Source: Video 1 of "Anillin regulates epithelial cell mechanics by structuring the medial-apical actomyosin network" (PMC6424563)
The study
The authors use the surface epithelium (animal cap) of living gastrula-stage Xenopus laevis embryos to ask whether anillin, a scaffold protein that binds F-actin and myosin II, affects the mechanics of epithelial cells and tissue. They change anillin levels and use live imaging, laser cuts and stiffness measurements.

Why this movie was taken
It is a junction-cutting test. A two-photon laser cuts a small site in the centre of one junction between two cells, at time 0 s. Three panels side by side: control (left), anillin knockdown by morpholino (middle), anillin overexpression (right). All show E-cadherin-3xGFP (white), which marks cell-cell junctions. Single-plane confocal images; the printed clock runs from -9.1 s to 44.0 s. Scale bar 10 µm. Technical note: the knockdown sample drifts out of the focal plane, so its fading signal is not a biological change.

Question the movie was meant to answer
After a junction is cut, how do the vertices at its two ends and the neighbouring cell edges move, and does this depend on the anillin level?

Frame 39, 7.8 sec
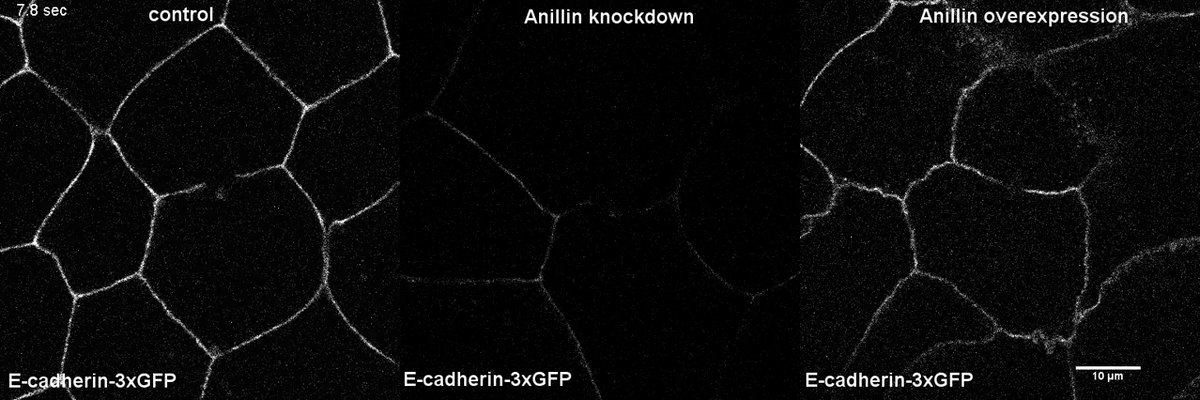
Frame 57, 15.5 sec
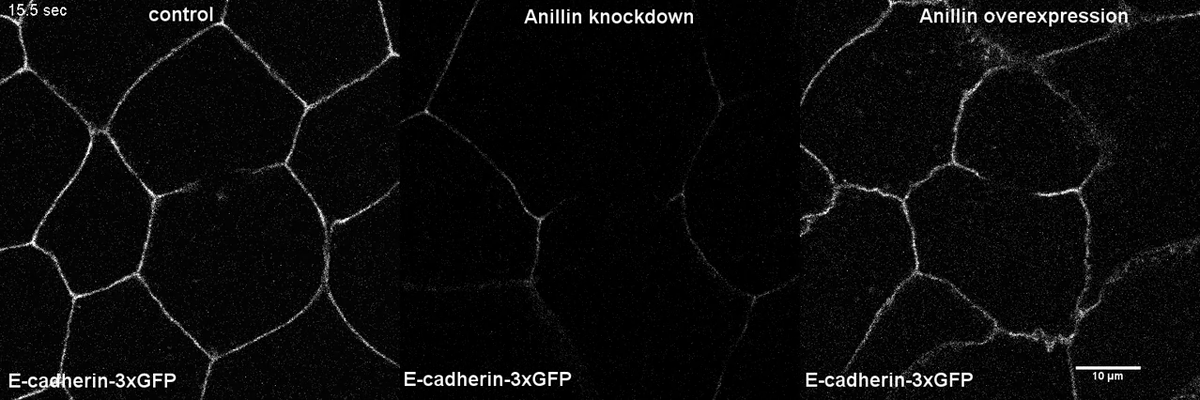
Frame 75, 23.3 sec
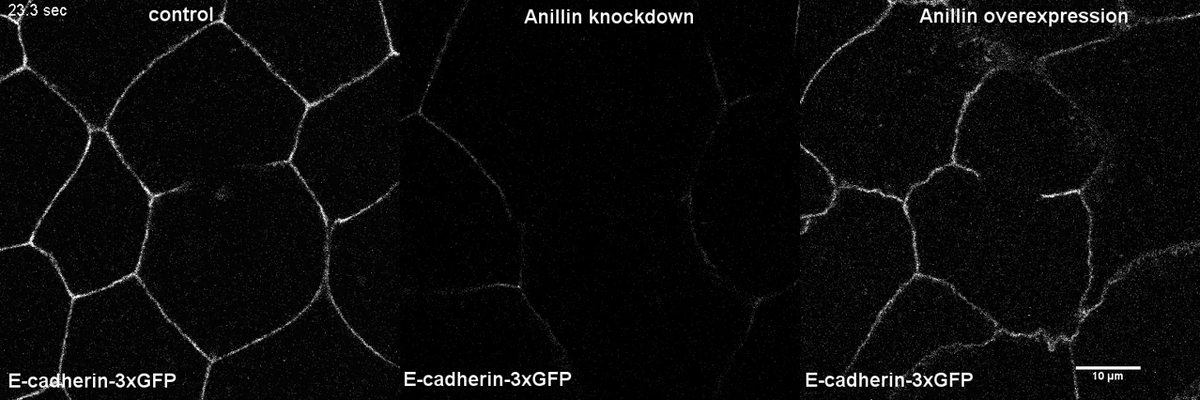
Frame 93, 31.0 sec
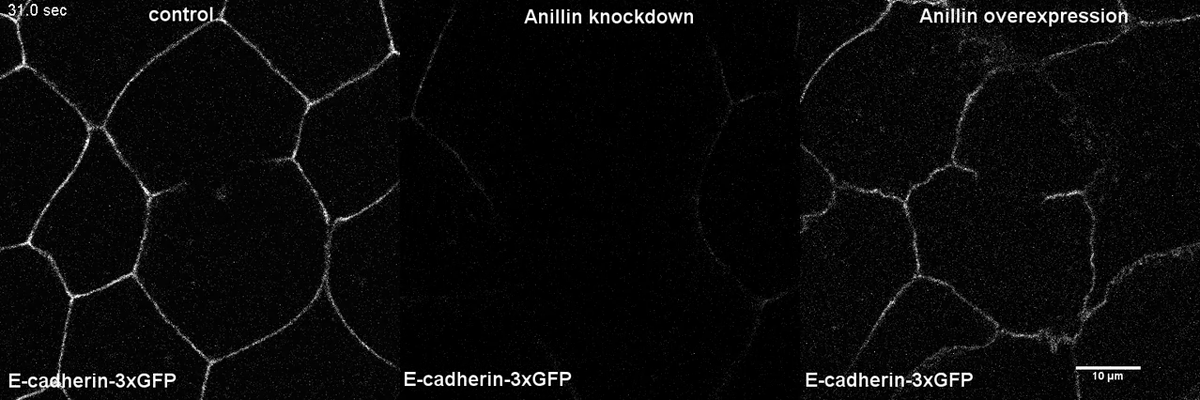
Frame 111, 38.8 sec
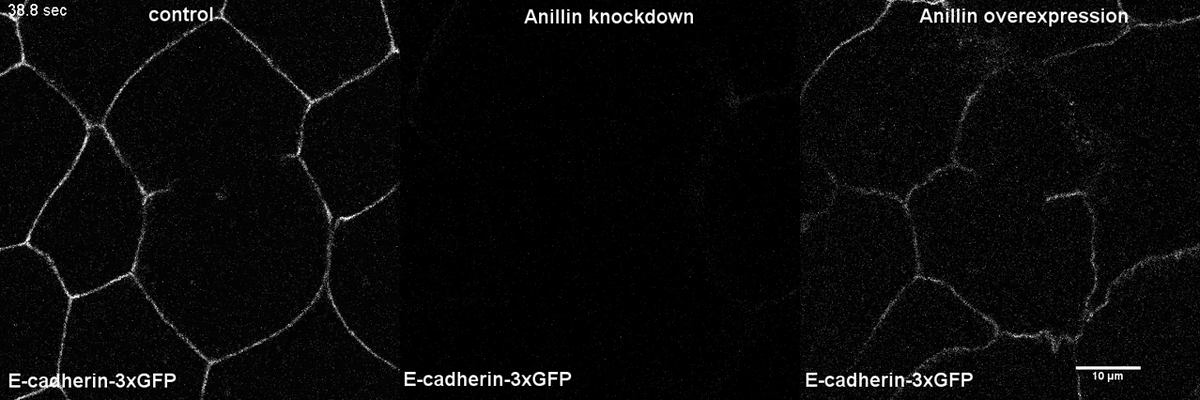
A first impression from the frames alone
A vertex seems to move fastest once its E-cadherin stub is lost, and holds where the stub survives. Seen: in knockdown the left stub becomes hard to find at about 10-15 s, and the left vertex then makes its largest moves. In control the right stub thins to a trace by about 35-37 s, and the right vertex moves most after that. In overexpression both stubs shorten, but a straight right stub and a hooked left stub persist and the vertices stay put. Inference: recoil may be limited by how fast the broken contact and its remaining cortex give way, more than by tension released at the cut. Anillin level could then set stub durability. This would also explain why recoil speeds up when an elastic release should slow down. One cut per condition, and stubs could be leaving focus, so moderate confidence only.

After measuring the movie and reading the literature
Stub loss alone does not time vertex release
After one cell-cell junction is cut, loss of the broken contact and fast movement of its end point go together at 6 of 10 measured ends but not at the other 4, and the clearest case, where cells peel apart sideways before the ends move, is already described in the source paper.

The tests that would establish cause (many cuts, z-stacks, a marker of the opening, a second cut at the stub base) cannot be run on these files, so cause stays untested.

The first reader proposed that a vertex is held by the E-cadherin stub left after a cut and moves fast once that stub is lost. Of 10 measured ends in 5 cuts, 6 fit and 4 do not. Fitting: control right, gradually (0.05 to 0.16 µm/s as its stub fades); both overexpression ends, where stubs persist and vertices barely move; both EtOH ends and jasplakinolide left in video 8. Against: knockdown left triples its speed, 0.14 to 0.43 µm/s, while its inner stub is still about ten times a blank-region null, and keeps 0.44 as the stub goes at 17-19 s, although the outer stub thins during the rise. Knockdown right keeps about 0.14 µm/s through stub loss. Control left speeds up with its stub visible. The jasplakinolide right stub forks by 27-40 s, but its vertex waits to about 54 s.

In video 8 EtOH, vertices drift for 40 s with bright stubs, then reach 0.23 and 0.17 µm/s as both stubs splay. With jasplakinolide both vertices go together, late. I read these 2 of 5 cuts as cells losing contact and vertices then moving, at about 50%. Several results oppose a wider claim. No clear splaying preceded the speed-up in video 1. The order of splaying and speed in EtOH is unresolved. In video 2, the one movie where the opening is seen, the vertex by eye moves little along the cut, matching the authors' note. Shared timing from wound widening is not excluded (30%). Focus loss affects late knockdown and late overexpression.

The paper already reports the strong form: in some jasplakinolide and overexpressing cells, vertices separate only after perpendicular separation near the vertex. Its counts make stub splaying rarer in knockdown (about 10% against 53%, and 33% against 58% in a second set), while knockdown recoils fastest. That goes against stub durability as the anillin effect.

What I did not find in print is end-by-end timing. Joint release of both vertices is clear in 2 of 5 cuts, with stubs splitting at different times in only 1, and knockdown goes against it. It is a small lead.

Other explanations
1. First reader's model, stub durability sets recoil and anillin sets durability: 6 of 10 ends fit, 4 of 10 do not; the paper's knockdown splaying count also goes against it, although splaying is not the same as stub loss. About 15%.
2. Stub loss and late speed are separate consequences of elapsed time, wound widening or apical collapse: fits joint speed-up of both ends (EtOH, jasplakinolide, control) and of uncut knockdown vertices; against it, knockdown ends differ (left 0.14 to 0.44, right 0.10 to 0.14 µm/s). Not excluded. About 30%.
3. Focus drift makes stubs disappear: contributes in knockdown after about 18 s (arm signal 52 to 26 between 14 and 19 s) and in late overexpression; it does not explain prongs splitting in video 8 while neighbouring arms stay visible. About 5% as the whole explanation.

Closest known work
PMC6424563 (opened, source; the only paper opened): the same sequence, peeling near the vertex and then vertex separation, in jasplakinolide and overexpression. Left as new: only end-by-end timing, including joint release in 2 of 5 cuts. PMC9240675 (abstract opening only): theory of peeling of bonded membranes, no junction cuts. PMC5361196 (abstract opening only): tension on cadherin in early Xenopus epithelium; no stub-speed relation in the part shown. Five searches returned no paper relating stub loss to vertex speed; they cover titles and abstracts only.

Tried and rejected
First vertex tracker on knockdown left lagged the true corner (kymograph); replaced by seeded refitting, with manual seeds. Threshold stub lengths jumped erratically in dim knockdown and in control, so near-stub intensity with a blank-region null was used for knockdown left. The video 8 stub measurement failed on the scale bar: splitting times there are by eye, and the scale (83 px = 10 µm) was set by hand, so absolute speeds are approximate. Jasplakinolide left vertex moved slightly inward (about 0.5 µm) before release. Interior haze in video 8 was uninformative because an edge probably crossed a reference box. Video 2 was not tracked. 'Only three cuts' in my first draft was wrong: 5 were tracked.

